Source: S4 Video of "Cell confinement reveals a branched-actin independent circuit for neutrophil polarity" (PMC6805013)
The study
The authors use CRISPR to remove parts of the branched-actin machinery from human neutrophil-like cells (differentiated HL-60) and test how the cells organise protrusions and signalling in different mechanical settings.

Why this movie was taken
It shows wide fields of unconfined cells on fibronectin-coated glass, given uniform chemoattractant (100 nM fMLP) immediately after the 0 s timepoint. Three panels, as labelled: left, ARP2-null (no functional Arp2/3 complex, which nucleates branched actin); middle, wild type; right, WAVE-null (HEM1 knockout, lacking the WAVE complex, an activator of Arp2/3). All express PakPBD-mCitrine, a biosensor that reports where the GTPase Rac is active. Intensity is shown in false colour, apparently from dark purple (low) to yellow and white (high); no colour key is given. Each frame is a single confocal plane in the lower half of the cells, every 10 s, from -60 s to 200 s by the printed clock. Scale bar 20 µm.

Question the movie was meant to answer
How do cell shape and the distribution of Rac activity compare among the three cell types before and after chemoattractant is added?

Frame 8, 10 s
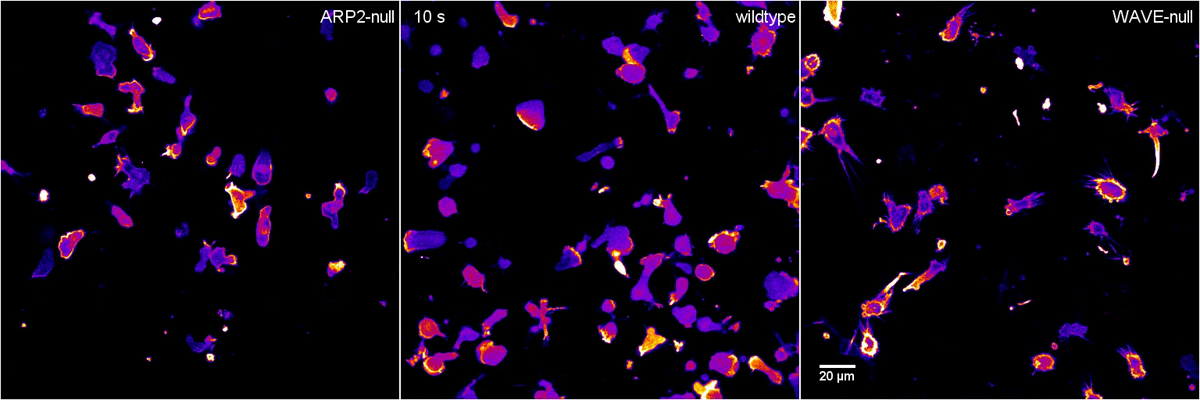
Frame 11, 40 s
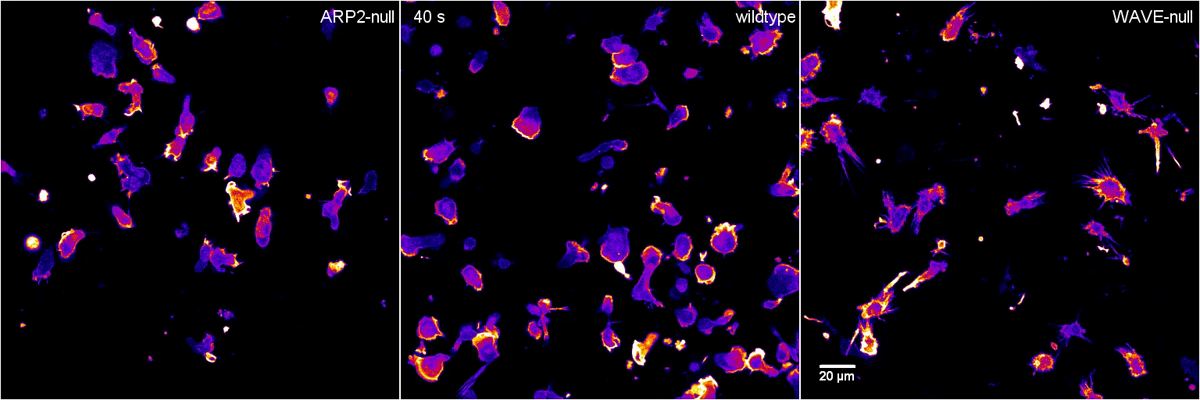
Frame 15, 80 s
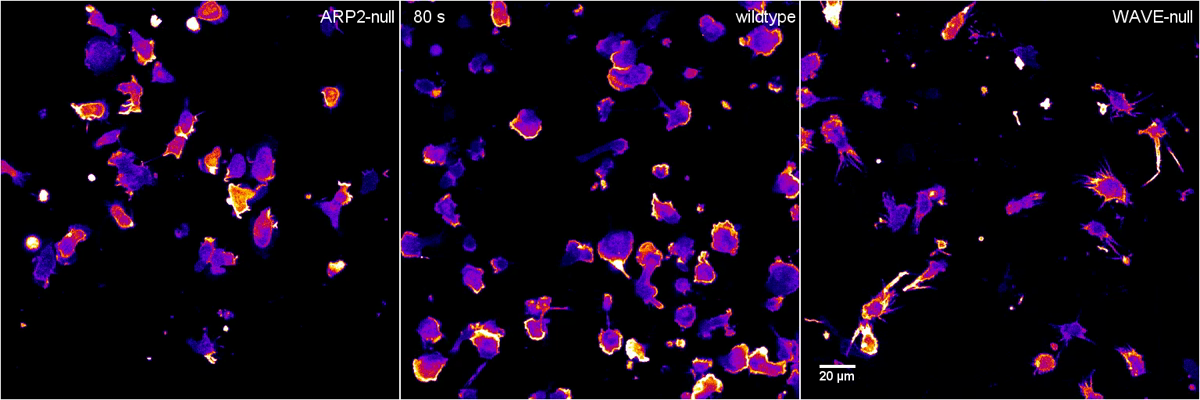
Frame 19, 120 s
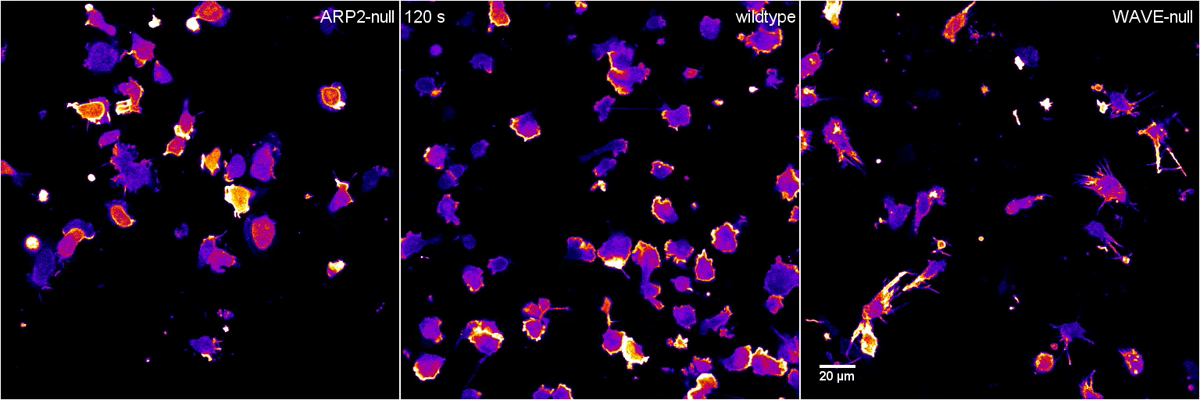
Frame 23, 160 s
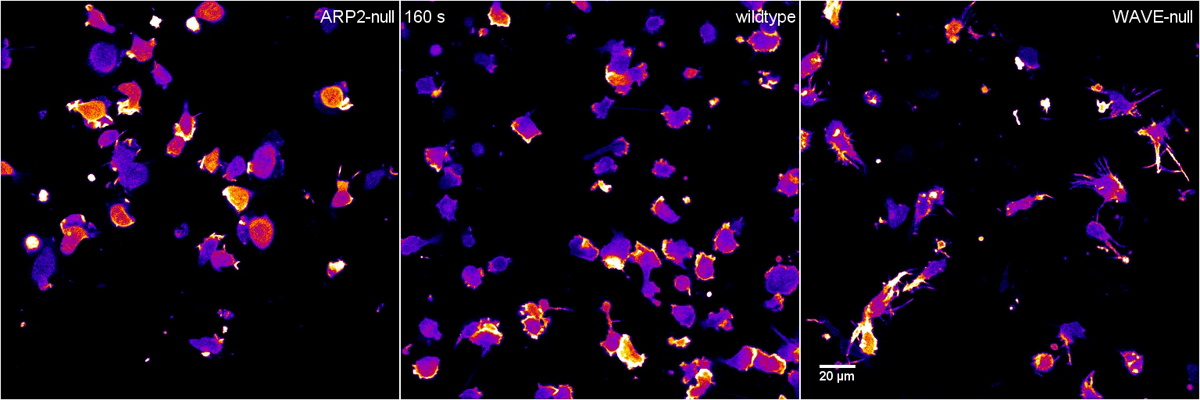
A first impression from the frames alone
Wild-type cell appears to capture and absorb, or merge with, a sensor-bright neighbour or fragment. Seen: a saturated ovoid body stays almost unchanged from -60 to 0 s. A large dim cell approaches with its Rac-rich edge facing it, and by 10 s a bright bridge joins them. From about 30 s the ovoid is attached to that edge. It thins to a tail by 60-90 s, then becomes a broad saturated crescent with a trailing thread at about 100-150 s. By 190-200 s only patches remain and no separate ovoid is visible. Known: neutrophils can engulf dying cells or bite off pieces of neighbours, and Rac drives phagocytic cups. Inference: this could be engulfment, trogocytosis, or fusion with a fragment. The crescent may be content or membrane from the bright body rather than new Rac activity. The notes do not describe this event.

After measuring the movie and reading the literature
Neutrophil contacts bright body, which spreads, then fades
In one wild-type neutrophil-like cell, a very bright small body becomes attached, flattens into a crescent along the cell's edge and then loses most of its signal within about 30 seconds, but a single flat image series cannot show whether it was swallowed, overridden, burst, merged, or partly just the cell's own signalling.

The cause cannot be tested here: there is one event in one field, one focal plane, one label and clipped brightness. The event itself is real. A compact, nearly saturated body sits almost still in the wild-type panel while a larger dim cell approaches. At 0 s a faint process bridges the gap; at 10 s it is bright. From 30-40 s they are joined. The body narrows into a tail, then becomes a broad cap along the larger cell's lower edge by 100-150 s. Between 170 and 200 s its bright sum falls from 43.2k to 10.2k and the pair's total by at least 29%. With movement allowed for, every other large clipped patch in the panel keeps at least three quarters of its signal over 30 s; this site keeps 0.18-0.21. That rules out focus or bleaching across the field.

Early fusion is poorly supported. A soluble sensor should spread through a joined cytoplasm in seconds (established knowledge), yet a steep boundary lasts to about 160 s. Later the partner's interior rises by 22%, against a control median of 5%, but a dim cell touching a bright cell that stayed separate also brightened. Even mixing of the visible signal would give about 93 units; the far interior reached 59. Unknown cell height prevents a true balance sheet, so late fusion stays possible but unlikely.

The former crescent stays 96% filled while its mean drops from 220 to 100, so cell of ordinary brightness occupies that place. This fits a bright body flattened against the cell and then overridden or engulfed out of plane. It also fits the large cell's own contact-induced Rac patch switching off. A last test raised that rival: two dim cells with no bright donor built a contact patch of similar area, 199 against 228 bright pixels, though with fewer clipped pixels. I still prefer the first reading, because the cap grows out of the bright body, but completed engulfment is about one chance in five.

Nothing similar appeared in sampled frames of five other movies, none of which offers a fair test. The paper does not describe the event in the passages searched, and its Methods drop colliding cells that could not be segmented. Neutrophil uptake of dying neutrophils or their remnants is known in mouse lung, and uptake of apoptotic cells in human neutrophils in vitro. What is left as new is one ambiguous live example. The CellTracker channel the authors recorded, or a z-stack, could decide.

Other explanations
1. The crescent is largely the large cell's own Rac-rich lamella, turned on at the contact and then off (about 25%; raised after). For: a pair of dim cells with no bright donor builds a patch of similar area at their contact (199 bright px, 77 >=235); switch-off returns sensor to the cytosol, predicting the unchanged footprint and modest interior rise. Against: the cap begins at the saturated body itself, which still has to go somewhere; growth at 100-150 s follows the panel-wide peak near 70 s, though a local contact response could do this; the donor-free pair has fewer clipped pixels (18 against 62).

2. Late fusion or cytoplasmic opening at 170-190 s (about 8%). For: interior rise of 22% against a 5% control median; footprint kept. Against: sharp boundary for over 120 s; no bright diffusion shoulder in the profiles; even mixing of the in-plane signal at 170 s would give about 93, but the far interior is about 59 and the whole-footprint mean 72; a dim cell touching the persistent yellow cell brightened 1.6x (60-160 s) and 1.16x (160-200 s) without absorption. Unknown cell heights prevent exclusion.

3. Lysis of the bright body with loss to the medium (about 12%). For: fast net loss. Against: the footprint stays filled, which would need the large cell to be there already.

4. Trogocytosis, i.e. a bite rather than the whole (about 5%): no separate remnant other than the dim thread is seen.

5. Field-wide focus loss, bleaching or display change (under 3%): no other large clipped patch falls below 0.75 in 30 s.

The remainder is unassigned.

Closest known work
Nearest: PMC1716176 (opened, passages): neutrophils containing phagosomes with apoptotic-neutrophil remnants in LPS-inflamed mouse lung, by electron microscopy and histochemistry. Same: neutrophil uptake of neutrophil material, if uptake is what happened here. Differs: fixed tissue with internal phagosomes demonstrated, and no live Rac reporter.

PMC5302790 (opened, passages): primary human neutrophils ingest apoptotic cells in vitro, serum-dependent and reduced by cytochalasin D. Differs: controlled assay with serum and infection, no Rac reporter.

PMC10293741 (opened, passages): live Rac-FRET in mouse neutrophils during polarisation, migration and particle phagocytosis. Differs: mouse cells, FRET probe, phagocytosis assays with opsonised beads.

PMC5815619 (abstract only): neutrophil trogocytosis of Trichomonas; a different target.

Left as new: only a live, single, ambiguous dHL-60 example with a Rac reporter. Six searches found no such film, which is not proof of absence.

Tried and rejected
Whole-cell watershed sums jumped between 100 and 110 s because the right-hand neighbour was merged; replaced by a box excluding it. A tail-tip brightness measure was contaminated before 120 s by a neighbouring cell and was not used. A tight-window loss census confused movement with fading and was repeated with a drift-tolerant window. Rejected: duplicated frames, global defocus or bleaching, early fusion. The interior gain was rejected as proof of transfer because a non-absorbing contact shows a comparable gain. Near-saturation was rejected as proof of foreign content because a donor-free contact reaches it. A supposed saturated patch on a right-hand neighbour proved to be an already bright separate fragment.

